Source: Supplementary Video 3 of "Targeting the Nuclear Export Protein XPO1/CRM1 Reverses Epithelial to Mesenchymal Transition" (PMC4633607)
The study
The authors use human mammary epithelial cells transduced with the single gene snail (HMLE-snail), a transcription factor that drives epithelial-to-mesenchymal transition and gives the cells an elongated, mesenchymal form. They test what happens when the nuclear exporter XPO1/CRM1 is blocked with SINE (Selective Inhibitor of Nuclear Export) compounds.

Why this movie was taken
It is one of four live recordings of HMLE-snail cells, each with a different treatment: DMSO (control), selinexor, KPT-185 (this one) and leptomycin B. KPT-185 is a SINE compound that inhibits XPO1; its dose in this movie is not stated. Cells were plated in a 100 mm dish, washed with PBS after 24 h, then incubated with the drug for 3 h while being recorded on an EVOS FL microscope at a stated 40X. Single greyscale transmitted-light view, no fluorescent marker, no printed clock or scale bar. 19 frames; the frame interval is not stated (about 10 min if they evenly span the 3 h).

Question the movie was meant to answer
Do the shape and arrangement of the cells change or stay the same during 3 h in KPT-185, and if they change, how and when?

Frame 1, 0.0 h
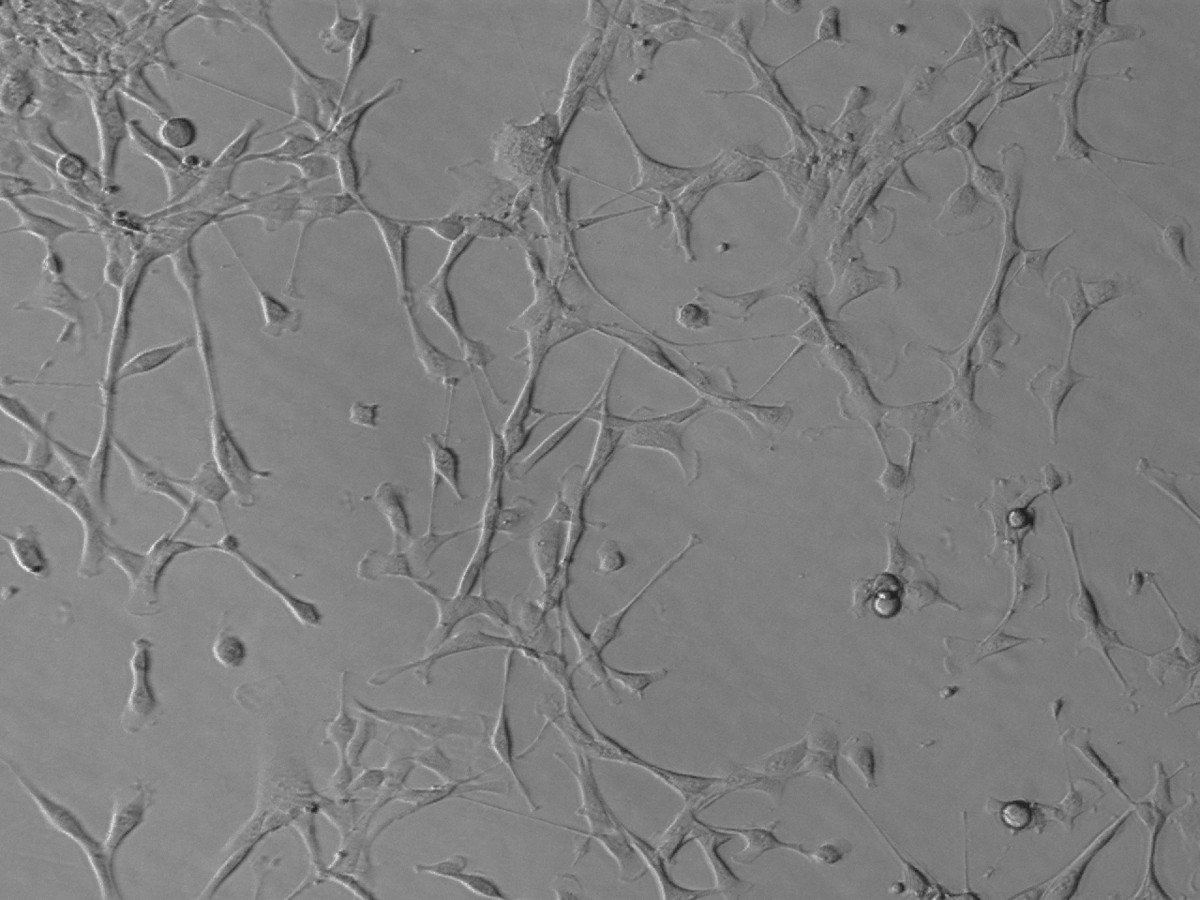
These human mammary epithelial cells have been pushed into a mesenchymal state by Snail, which in other work represses E-cadherin and other junction genes and favours a front-rear polarised, migratory cytoskeleton. In such cells, actin-driven protrusion at the front, adhesion to the dish and actomyosin contraction at the rear normally set shape and movement. KPT-185 acts upstream of all this: it blocks XPO1, so proteins carrying a nuclear export signal accumulate in the nucleus. The movie asks whether that disturbance reaches cell shape and arrangement within 3 h, either through altered transcription or through loss of regulators from the cytoplasm. Cargo location itself is invisible here without a label.

At the start most cells look strongly mesenchymal. They are spindle-shaped or branched, and they line up end to end in cords that join into an open network around bare substrate. One densely packed colony fills a corner, so crowded cells are present before any drug response. Snail has therefore not abolished cell-cell contact. Several cells extend fan-like, probably lamellipodial, edges into the gaps. One trails a long thin process back to a cord; it may have migrated away or been left behind as the cord drew back. A few round cells could be dividing, poorly attached or dying; one frame cannot tell.

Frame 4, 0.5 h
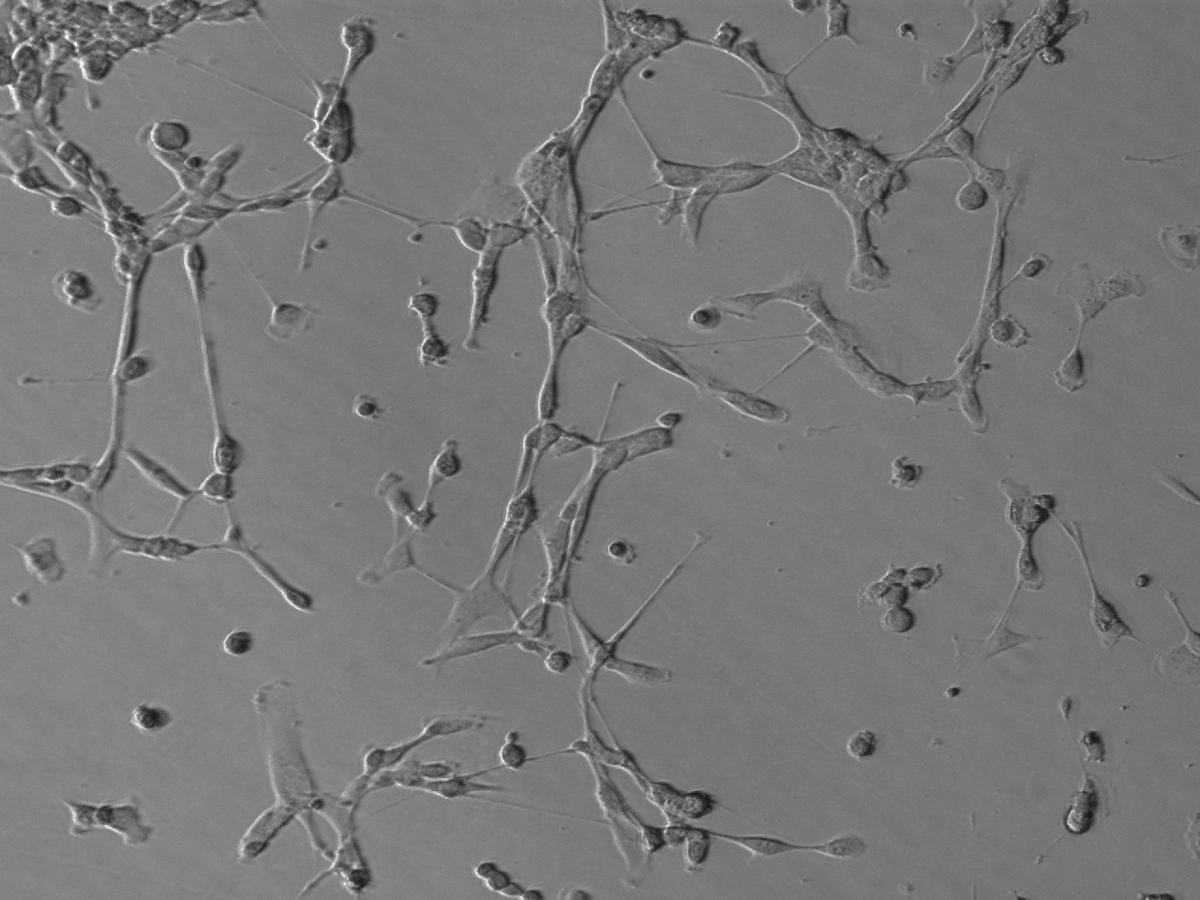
The cells are contracting and losing their hold on the dish, so the network is breaking up. Within the first ten minutes or so, many fan-like edges withdraw and spindle cells round up; cells of the dense colony also become plumper and more distinct. Cords then thin and snap: one pair of cells still joined to a cord tears free and shortens into a compact dumbbell. That recoil suggests the cords were under tension, probably from actomyosin pulling against weakening adhesions. Neighbours that stay attached are drawn into clumps and tight strands. Change slows after about 0.3 h.

The wash alone is unlikely to explain this. Cells in the DMSO recording, washed by the same protocol, keep their spread edges and cords between their first two frames, whereas the selinexor and leptomycin B dishes contract in their first interval as this one does. This favours an effect of XPO1 inhibition. With one recording per treatment, dish-to-dish handling is not excluded, nor are off-target reactions, since these inhibitors carry a reactive Michael acceptor (PMC7221118). The onset is very fast for a Snail-to-epithelial transcriptional switch, and no new cobblestone sheet forms. Some cells remain spread, and the one trailing a process barely moves.

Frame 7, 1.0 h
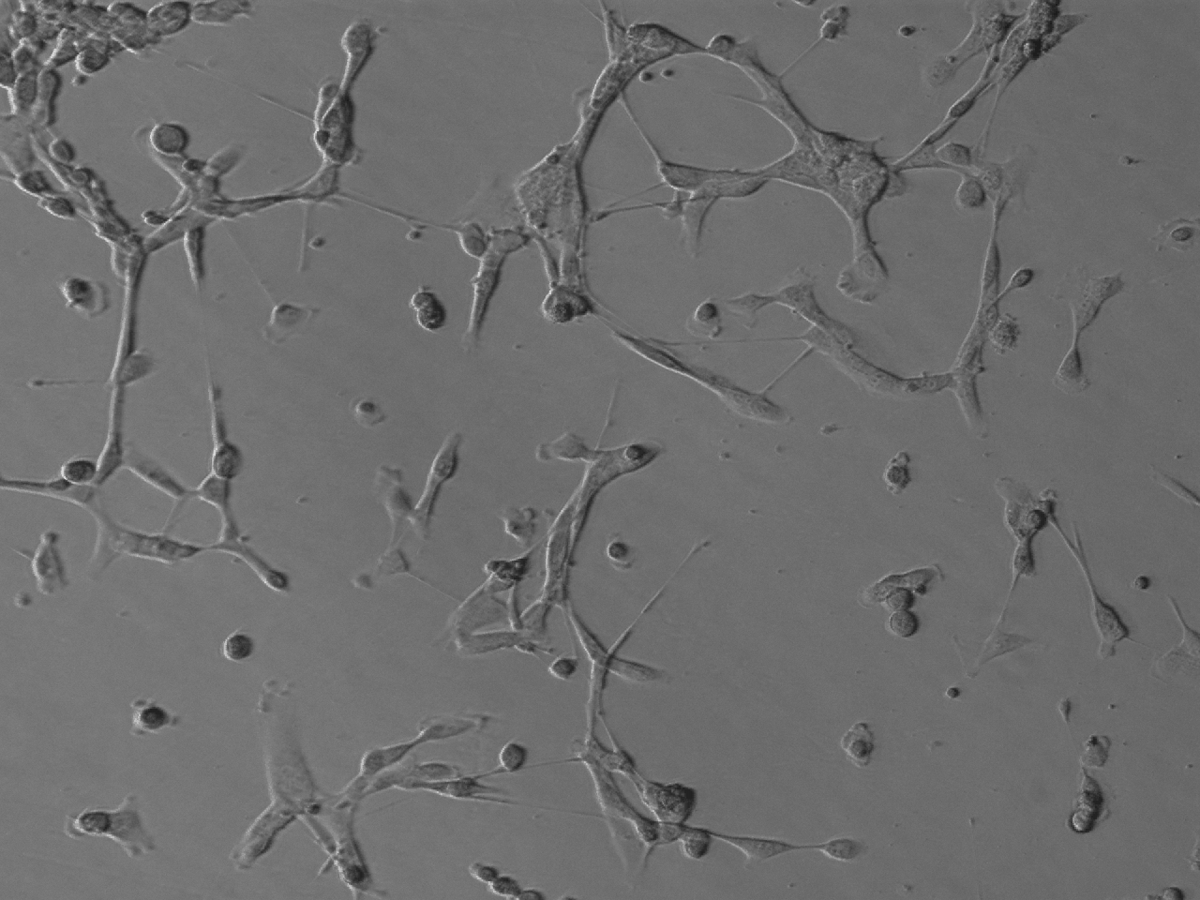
The central cord fails under its own tension, while other cells begin to spread again. Between 0.5 and 0.7 h the cord parts between two junctions. Its upper end recoils into a rounded clump, and the cells below are pulled toward their remaining anchors, rounding into another clump that by 1.0 h has left one cell behind. The fast snap followed by slower gathering fits elastic release and then continued actomyosin contraction. Near the dense colony, a long strand thins to a faint thread as its cell material withdraws toward both ends, and the dumbbell pair closes into a doublet.

Elsewhere, several rounded cells put out thin, ruffled or blebby margins, the cell left behind by the clump begins to flatten, and one bulbous cell lengthens into a spindle. Actin protrusion and substrate adhesion therefore still work in KPT-185. Re-spreading with the drug still present means the contraction is not a fixed end state; it could reflect adaptation to the drug or recovery from handling, and the movie does not separate these. The loss of hold is local rather than general, and most of the surviving network remains mesenchymal, with no new epithelial sheet forming.

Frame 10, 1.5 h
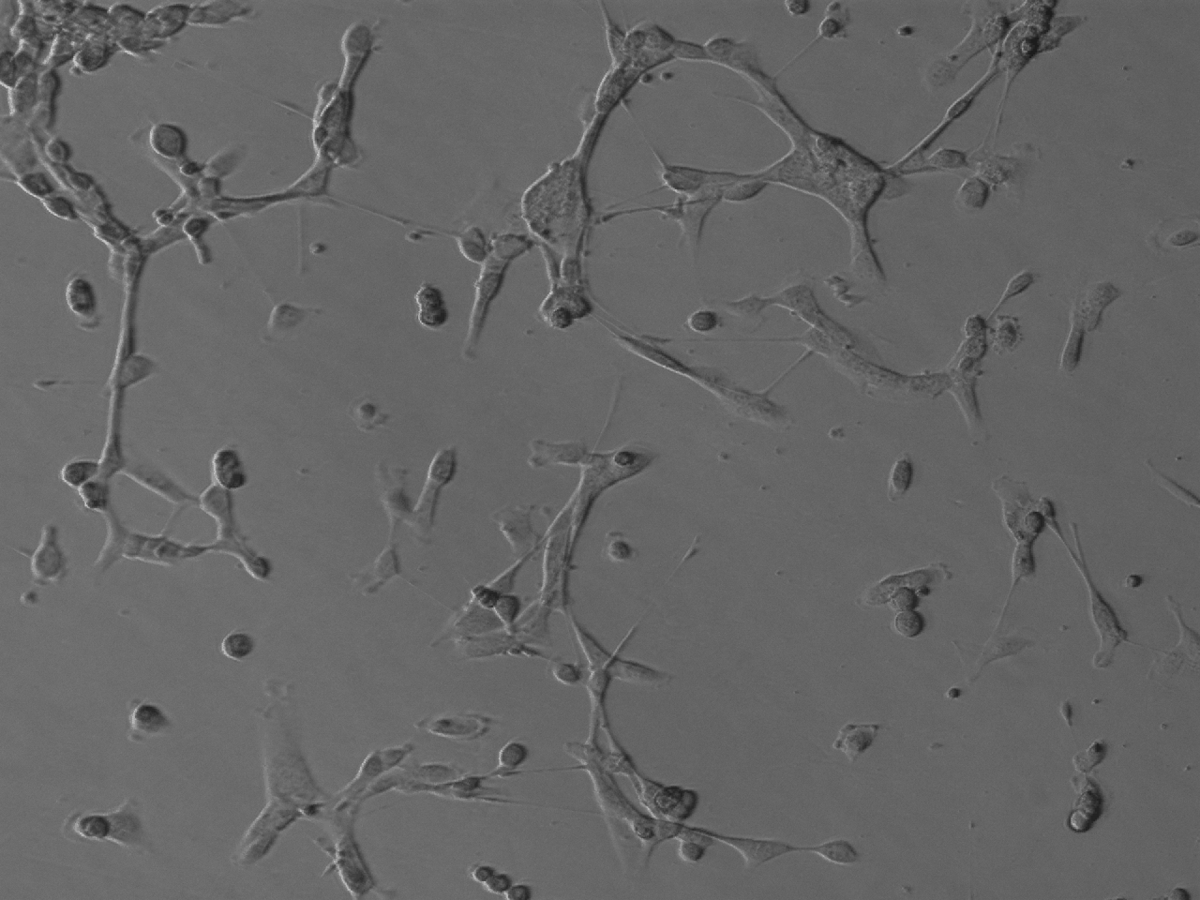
The network keeps coming apart one tensioned link at a time, while the cells between breaks hold their shape or spread. The thread near the dense colony snaps by 1.2 h, and its ends recoil into a knob on the upper cord and a rounded body on the small loop below. By 1.3 h a side strand of that loop has collapsed into a knot of round cells. The cord on the far side of the network thins and then parts by 1.5 h, its lower cells bunching onto their remaining anchor. Thinning before rapid recoil again suggests actomyosin tension outlasting weak adhesions.

Elsewhere, a spindle cell leaves its branch and settles as a flat, separate cell, and a few round cells elongate into smooth ovals.

Such continued unravelling is not usual for these cells over this kind of recording: in DMSO the main cords stay joined throughout, although single cells there also round up. The early contraction probably left the remaining links loaded and thin, so late breaks could be its delayed mechanical result without any new drug action. Most cells remain mesenchymal, and no new epithelial sheet is forming.

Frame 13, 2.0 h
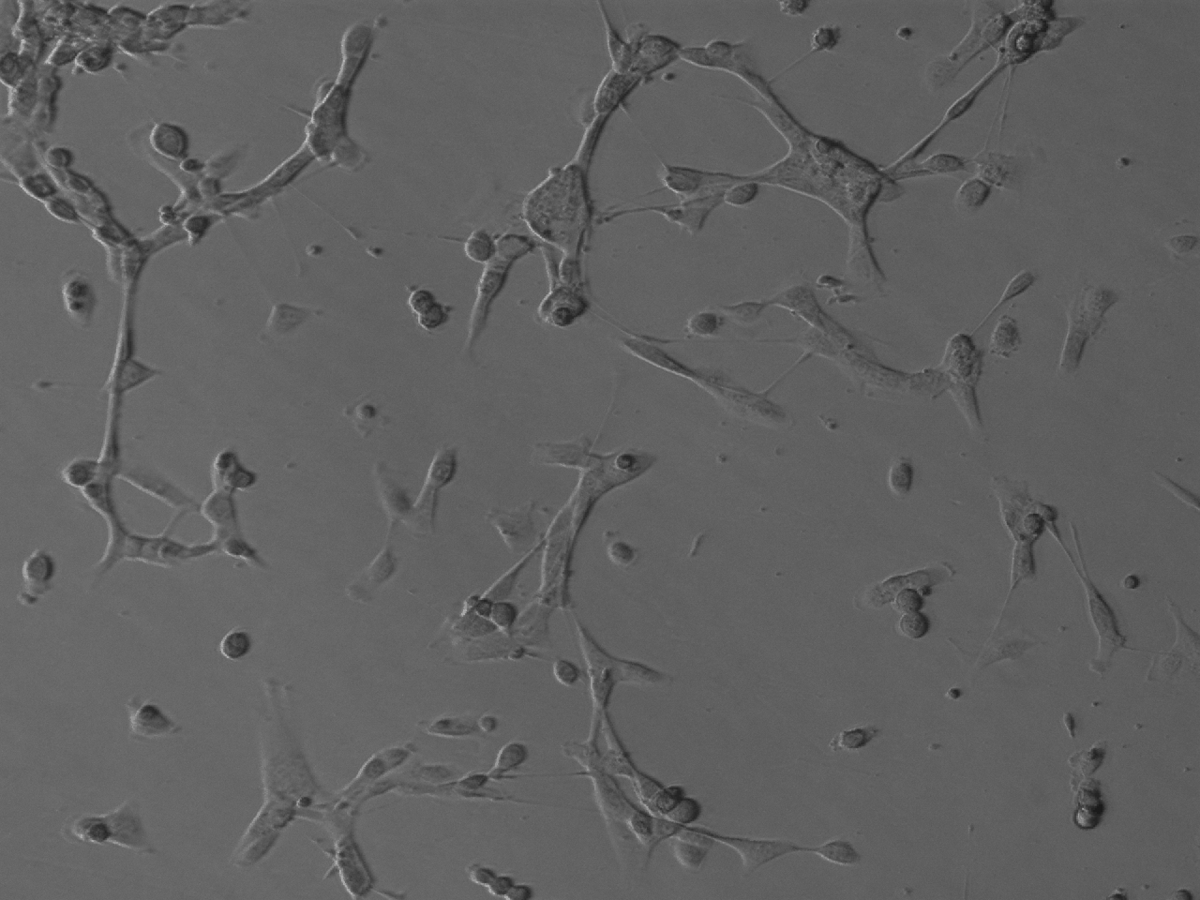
The network is settling: its cords mostly hold, and the remaining changes are local release of anchors and mixed responses of single cells. Where a branch near the dense colony was bent toward the central cells, its corner lets go by 1.7 h and the branch straightens. The thin thread bridging from that corner parts only between 1.8 and 2.0 h, with little recoil. The corner was therefore probably held mainly by adhesion to the dish, and the branch's own tension straightened it.

Elsewhere, a long process on the lower central cord withdraws by 1.7 h, leaving its tip stuck to the dish, so that adhesion outlasted the process.

Some compact cells regain margins: a round cell flattens against a neighbouring strand, and one isolated blebby cell becomes a smooth oval with a thin margin. Others go the opposite way. A cell outside the small loop pulls in its broad process and loses its last fine tether by 2.0 h, and a spindle lying along an arm of the branched group begins to shorten and thicken. Adhesion and protrusion are thus failing in some cells and working in others, which argues against both uniform death and uniform recovery. Fewer cords break in this half hour, but those spanning open gaps probably remain under tension. Surviving cords stay mesenchymal, without epithelial packing.

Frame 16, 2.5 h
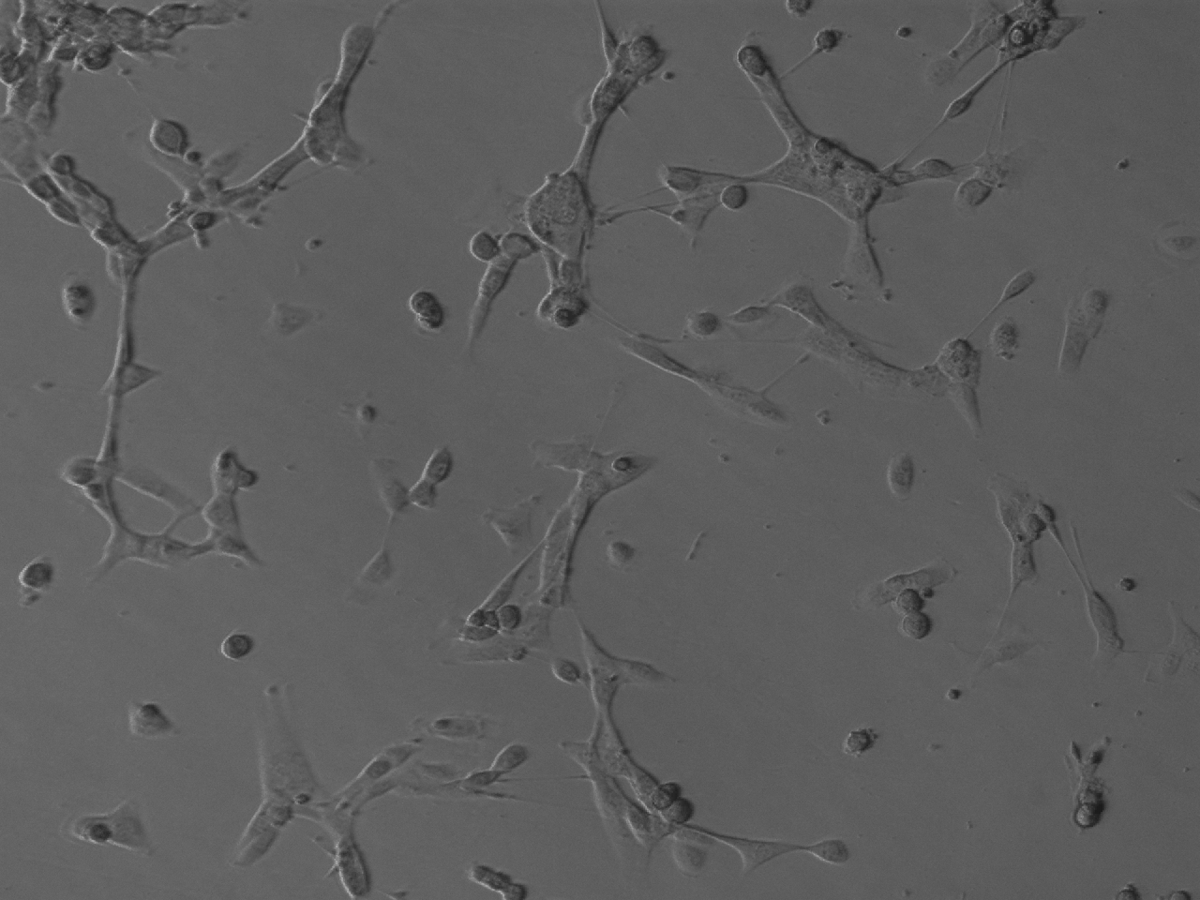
The surviving network still carries enough tension to break a major link. Between 2.0 and 2.2 h the bridge from the top of the central cord to its branched neighbour parts. Both ends shorten within about one frame into rounded caps and then hold still. Such fast recoil followed by arrest again fits actomyosin tension released at one weak contact. Over the same step and the next, the arm on the opposite side of the branched group thins from a cord to a fine thread, as its near end draws into the group; it stays connected, and the group's other arms hold. Losing one bridge probably shifted the balance of pull on the arm facing it.

By 2.3 h the fine tethers beneath the branch near the dense colony are lost too, yet the flat cell one of them reached stays spread: its own adhesions suffice. In the small V-shaped group, the spread base of one cell withdraws by 2.5 h into a compact two-lobed form, more likely retraction than division. The spindle lying along the branched group's arm completes its rounding into a smooth sphere, and a separate spindle rounds and blebs, while another cell gains a thin margin. Rounding could be detachment or entry into mitosis.

Cell responses therefore remain mixed, and most anchored cords stay mesenchymal.

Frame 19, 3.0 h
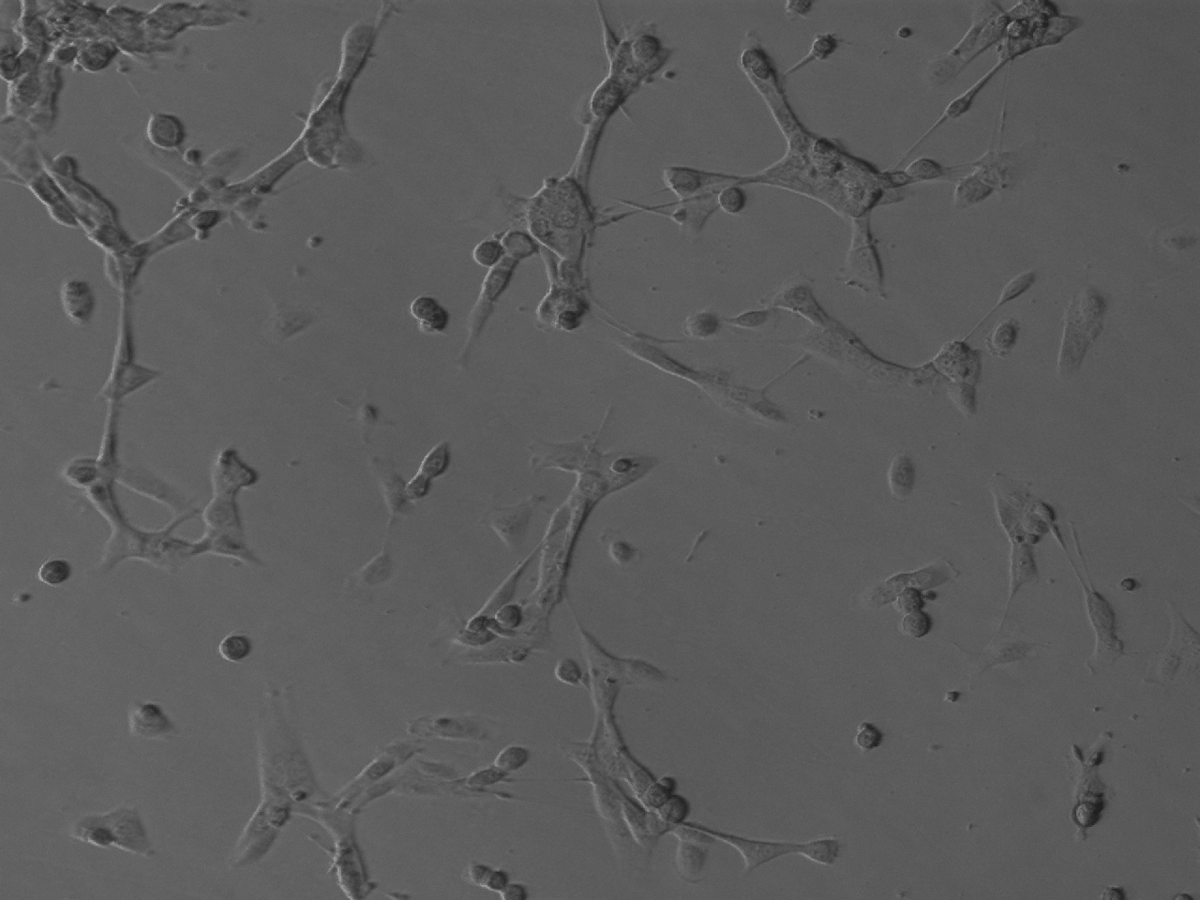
The surviving network holds for this last half hour: no major cord parts, and each junction keeps its position, so adhesion and tension are close to balanced on this timescale. The main activity is in single cells. The untethered cell outside the small loop blebs at 2.7 h, is a smooth sphere by 2.8 h, and shifts by roughly a third of its diameter by 3.0 h, so it is only loosely held. Two scattered cells also bleb; at 3.0 h one has a few large smooth lobes, and the other is smooth on one side and still blebbing on the other. Two of these three had already been smoother and then blebbed again, so smoothing here is a passing phase and not proof of recovery. In other cells a single bleb grows and retracts within a few minutes (PMC4632591), well below the frame interval. Apoptosis, weak adhesion and rounding for mitosis cannot be told apart.

In the V-shaped group, the flat cell narrows as a faint thread appears between it and a small body above, and its neighbour's base draws in to a round lobe.

Over 3 h in KPT-185, the arrangement thus changed through early contraction and local breaks, while most anchored cells stayed mesenchymal and no new epithelial sheet formed. The DMSO network kept its cords and spread cells, so the collapse probably depends on the drug, although each treatment has only one recording.

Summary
Snail-expressing mammary cells join into a network whose form depends on three things: actomyosin tension along the cords, contacts between cells, and adhesion to the dish. At 0.0 h, spindle-shaped and branched cells with fan-like edges form long cords beside one dense colony. Within the first ten minutes or so many edges withdraw and cells round up; by about 0.3 h several cords have snapped and recoiled into clumps. Link-by-link failure follows. The central cord parts between 0.5 and 0.7 h, a strand near the dense colony by 1.2 h, a far-side cord by 1.5 h, and the bridge to the branched group between 2.0 and 2.2 h, while the arm opposite that bridge thins to a thread. Thinning before some breaks, and fast recoil after several, suggest that tension outlasted weak contacts. Meanwhile some compact cells flatten or lengthen again from about 0.7 h, so protrusion and adhesion still work in KPT-185, but other cells keep rounding up or losing tethers. From 2.5 to 3.0 h the remaining cords hold, and scattered cells go on blebbing and smoothing. XPO1 cargo is not visible, so how the drug connects to these mechanics remains unknown.

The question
Shape and arrangement both change. Most of the change is early, and the largest step is between the first two frames: many cells lose spread edges, and by 1.0 h the continuous network has become shorter cords, clumps and isolated cells. Later change is local, and the 3.0 h frame nearly keeps the 2.5 h layout. Many anchored cells remain elongated, and no new cobblestone epithelial sheet forms, so the contraction is not evidence of reversed EMT. The comparison recordings favour a drug effect: the DMSO cells, washed by the same protocol, keep their cords and spread edges, whereas selinexor and leptomycin B produce a similar contraction in their first interval. The limits are one recording per treatment, unmatched fields, and a DMSO movie with 13 frames instead of 19, whose frame interval is not stated.

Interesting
First, cords fail one link at a time, often with recoil. This probably reflects actomyosin tension exceeding local cell-cell or substrate adhesion. I am fairly confident about tension, but not about which adhesion fails. Laser cutting with and without blebbistatin, plus imaging of paxillin and cadherins, would test this in KPT-185 and DMSO.

Second, the contraction appears within about one frame, which is surprisingly fast for an effect working through nuclear export. In HeLa cells given a lower leptomycin B dose, one cargo, RanGAP1, was estimated to need about 1.5 h to become nuclear in half the cells (PMC4624696); other cargoes may move faster. Rapid loss of a cytoplasmic regulator, an off-target reaction of these reactive compounds (PMC7221118) or a handling difference could explain it. Cells with an XPO1 Cys528 mutation, which should resist the drug, imaged every minute beside an export reporter, would separate an XPO1 effect from the others.

Third, early contraction is followed by partial re-spreading with the drug still present, here and in the selinexor and leptomycin B dishes. I cannot say whether this is adaptation to XPO1 block or recovery from a brief shock. Adding drug without a wash, and renewing it at 1 h, would help.

Fourth, some rounded cells alternate between blebbing and smooth outlines, so neither repair nor apoptosis can be read from one smooth frame. LifeAct, a DNA dye and a caspase-3/7 reporter, imaged faster and beyond 3 h, would distinguish these.

